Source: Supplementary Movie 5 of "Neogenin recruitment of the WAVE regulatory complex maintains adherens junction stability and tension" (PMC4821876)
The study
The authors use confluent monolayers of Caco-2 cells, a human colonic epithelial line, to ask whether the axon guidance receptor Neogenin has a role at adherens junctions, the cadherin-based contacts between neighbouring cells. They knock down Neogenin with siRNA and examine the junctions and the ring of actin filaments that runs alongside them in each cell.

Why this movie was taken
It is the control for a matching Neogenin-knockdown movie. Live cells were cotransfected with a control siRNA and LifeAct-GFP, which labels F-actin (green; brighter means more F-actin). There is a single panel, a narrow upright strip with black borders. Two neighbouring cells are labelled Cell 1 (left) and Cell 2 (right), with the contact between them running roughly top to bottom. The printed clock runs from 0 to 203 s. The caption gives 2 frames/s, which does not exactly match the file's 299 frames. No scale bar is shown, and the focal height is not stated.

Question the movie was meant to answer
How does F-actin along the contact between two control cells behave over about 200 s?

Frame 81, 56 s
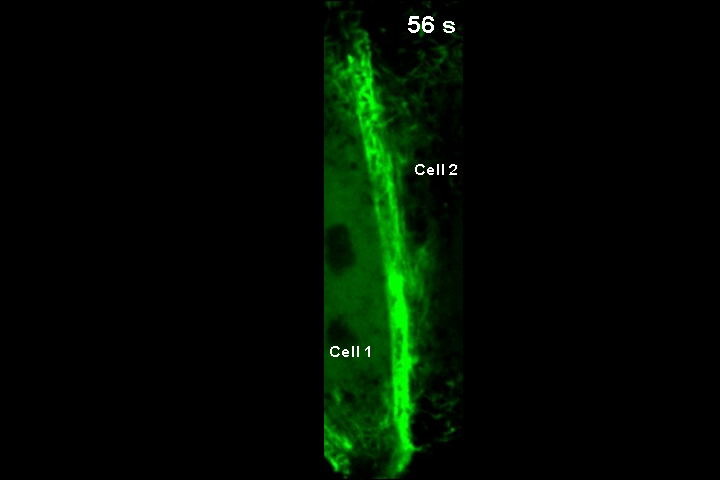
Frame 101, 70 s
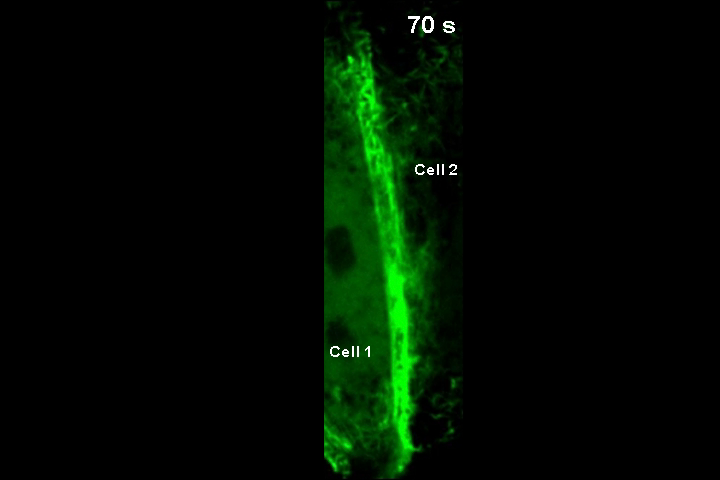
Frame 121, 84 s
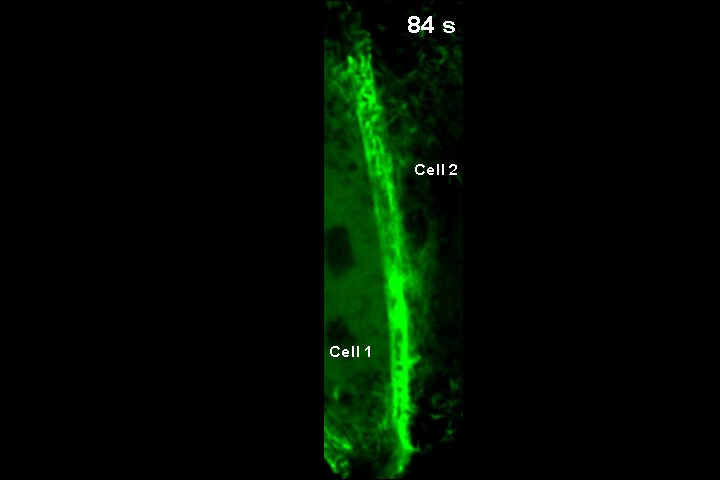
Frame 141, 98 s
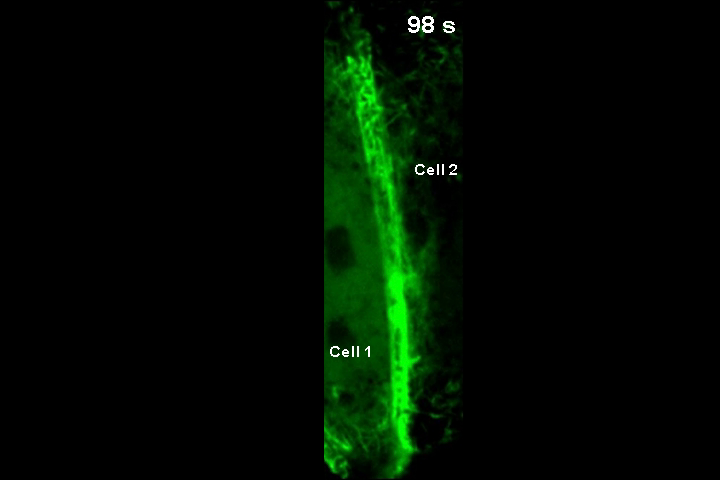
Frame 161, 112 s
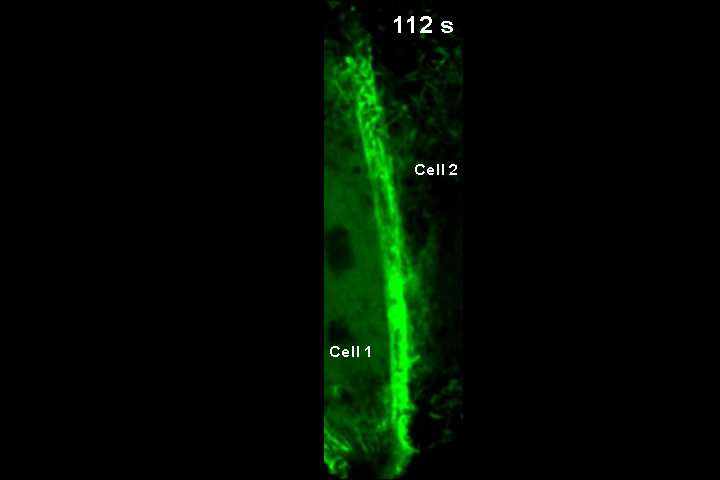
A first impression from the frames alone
A small rounded gap at Cell 2's edge becomes a cleft with a curled stump, then is partly re-bridged. Frames show: at about 56-70 s a small rounded F-actin-poor spot sits at Cell 2's edge, partly enclosed by a thin arc. It becomes an oblique cleft by 84 s, deepens to 112-126 s beside a curled or rounded stump, and is partly bridged by about 182 s. Cell 1's strand runs past throughout. Established knowledge: junctional bundles can be severed, pulled on by myosin, or displaced by membrane carriers and endocytic structures. Inference: the rounded start suggests a vesicle or membrane indentation that pushed the bundle aside or weakened it locally, rather than a simple snap. The stump stays close by instead of springing far away, so the bundle was probably held by lateral anchors or carried little tension there. One-sided failure and repair at a normal control junction is not explained by the background.

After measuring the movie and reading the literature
Small slow notch in a junction's actin belt
At one contact between two normal gut cells, a small notch slowly opened in one cell's side of the actin belt and partly filled again within about 200 seconds, with no sign that the belt was cut right through.

What could not be tested comes first. There is one control F-actin movie, one contact and one event, with both cells in the same colour and no z-stack, membrane, myosin or repair marker. Cause and frequency are untested.

The event is real. The movie is 30 distinct images 7 s apart. From the 56 s sample a dark spot separates toward Cell 2's edge and becomes a cleft. Repeat-image noise is about one grey level, drift is below half a pixel, and sharpness nearby does not fall.

How deep it goes depends on where Cell 2's strand is said to begin, because both cells are green. Counting everything right of the inner hole, the brightest path falls from 244 to 171 and returns to 219. Counting only the outer part, it falls from 218 to 93 and returns to 142. So the outer strand was deeply interrupted, an inner bridge remained, and recovery was partial with every mask. The bridge may include spill from Cell 1. Deepest time lies between 112 and 161 s.

The site is special in the dense belt: none of 9 windows above it dips by a quarter. It is not special in the belt as a whole: 5 of 15 overlapping upper windows do, and one falls and recovers similarly. The surroundings were already changing. An inner hole was present from 0 s, Cell 2's lower end had dimmed by about a quarter by 70 s, and all 3 lateral strands measured faded. Cell 1's strand stays but weakens too.

The first reader's 'not a simple snap' is supported: opening is slow and small. Low tension or lateral anchors are inference. The vesicle idea has only a few-pixel rounded shape in its favour and remains possible but unsupported. A pull by the lateral filament at the gap lost its force when the other filaments faded too. Strain damage with partial repair, and a local tilt out of the plane, both remain open.

I favour ordinary local remodelling with partial refilling, at about 0.55. The paper's FRAP shows junctional actin is mobile, but turnover here was not measured.

The paper calls the control rings stable and neither mentions nor plots a notch. At whole-belt scale that is fair against the knockdown, one contact each. The nearest opened paper, PMC3749209, describes spontaneous thinning and restoration in stress fibres. What is left as new is a single unexplained example in an epithelial belt, of low interest.

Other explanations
1. Vesicle or membrane indentation parting the strand (first reader), about 0.12. For: rounded spot and thin arc at 63-70 s. Against: only a few pixels wide; no lasting actin rim; actin-rimmed rings lie about 25 px away. Untested: no membrane or endosome channel.
2. Strain damage of the outer strand with partial repair, about 0.15 (raised after). For: deep outer loss with later part recovery at a single dense-belt site. Against: opens by only a few pixels over a minute or more; net local belt flow is about 2 px. Untested: no repair or myosin marker.
3. Out-of-plane shift or tilt, about 0.12. For: lower end dims too; no z-stack. Against: sharpness of the neighbouring belt and mesh is steady and rises in the stump; dense-belt windows stay bright.
4. Pull by the Cell 2 filament meeting the belt at the gap, about 0.03. For: present from 0 s and fades by 56-70 s. Against: 3 of 3 filaments fade; lip tip does not advance.
5. Rapid tensile snap, about 0.03. Against: slow; inner bridge stays. The paper's cut control junctions recoil at about 1.6 µm/s (Fig. 3c), but the movie has no scale, so this comparison is only qualitative.
6. Noise or compression: excluded (repeat SD 1.1; persistence).

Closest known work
Nearest opened: PMC3749209, spontaneous stress-fibre strain sites that thin, lengthen 2-5 µm in under a minute, and are restored with zyxin/paxillin. Same: spontaneous local F-actin loss and return. Differs: fibroblast stress fibres, measured elongation, repair markers. Left as new: at most one unreplicated example in an epithelial junctional belt, without cause shown.
PMC11118565 (opened): zyxin assemblies bridge and restore F-actin-depleted sites; different system, repair proven.
PMC7140442 (opened): epithelial circumferential bundles fragment within minutes of EGF; same structure, but induced and widespread.
PMC13575793 (opened): zyxin and LPP at Xenopus junctions where F-actin is stable; no gap event in passages read.
PMC12669973 (opened): review on actin and junction stability; general.
PMC7815704 (not opened, abstract): endothelial intermittent lamellipodia; lead only.
Stephenson 2019, Rho flares: seen only as a reference; not opened.

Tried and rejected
My first wording that the cleft 'joins' the inner hole: withdrawn, since the ridge between them stays at 172 or more. My first wording that the strand 'always' keeps a bridge of 171: narrowed to its inner edge, since stricter masks give minima of 135, 111 and 93. Control windows of a check were few and read every second image; replaced by all-image sliding windows. Half-belt kymograph: includes Cell 1 cytoplasm; survey only. Fixed boxes: confounded by about 3 px leftward belt movement; the apparent Cell 1 brightening (132 to 201) is that shift. Filament pull: rejected as specific. Lip extension: tip stays at 413-415 px to 126 s. Knockdown comparison: losses at many places, no one-to-one match.

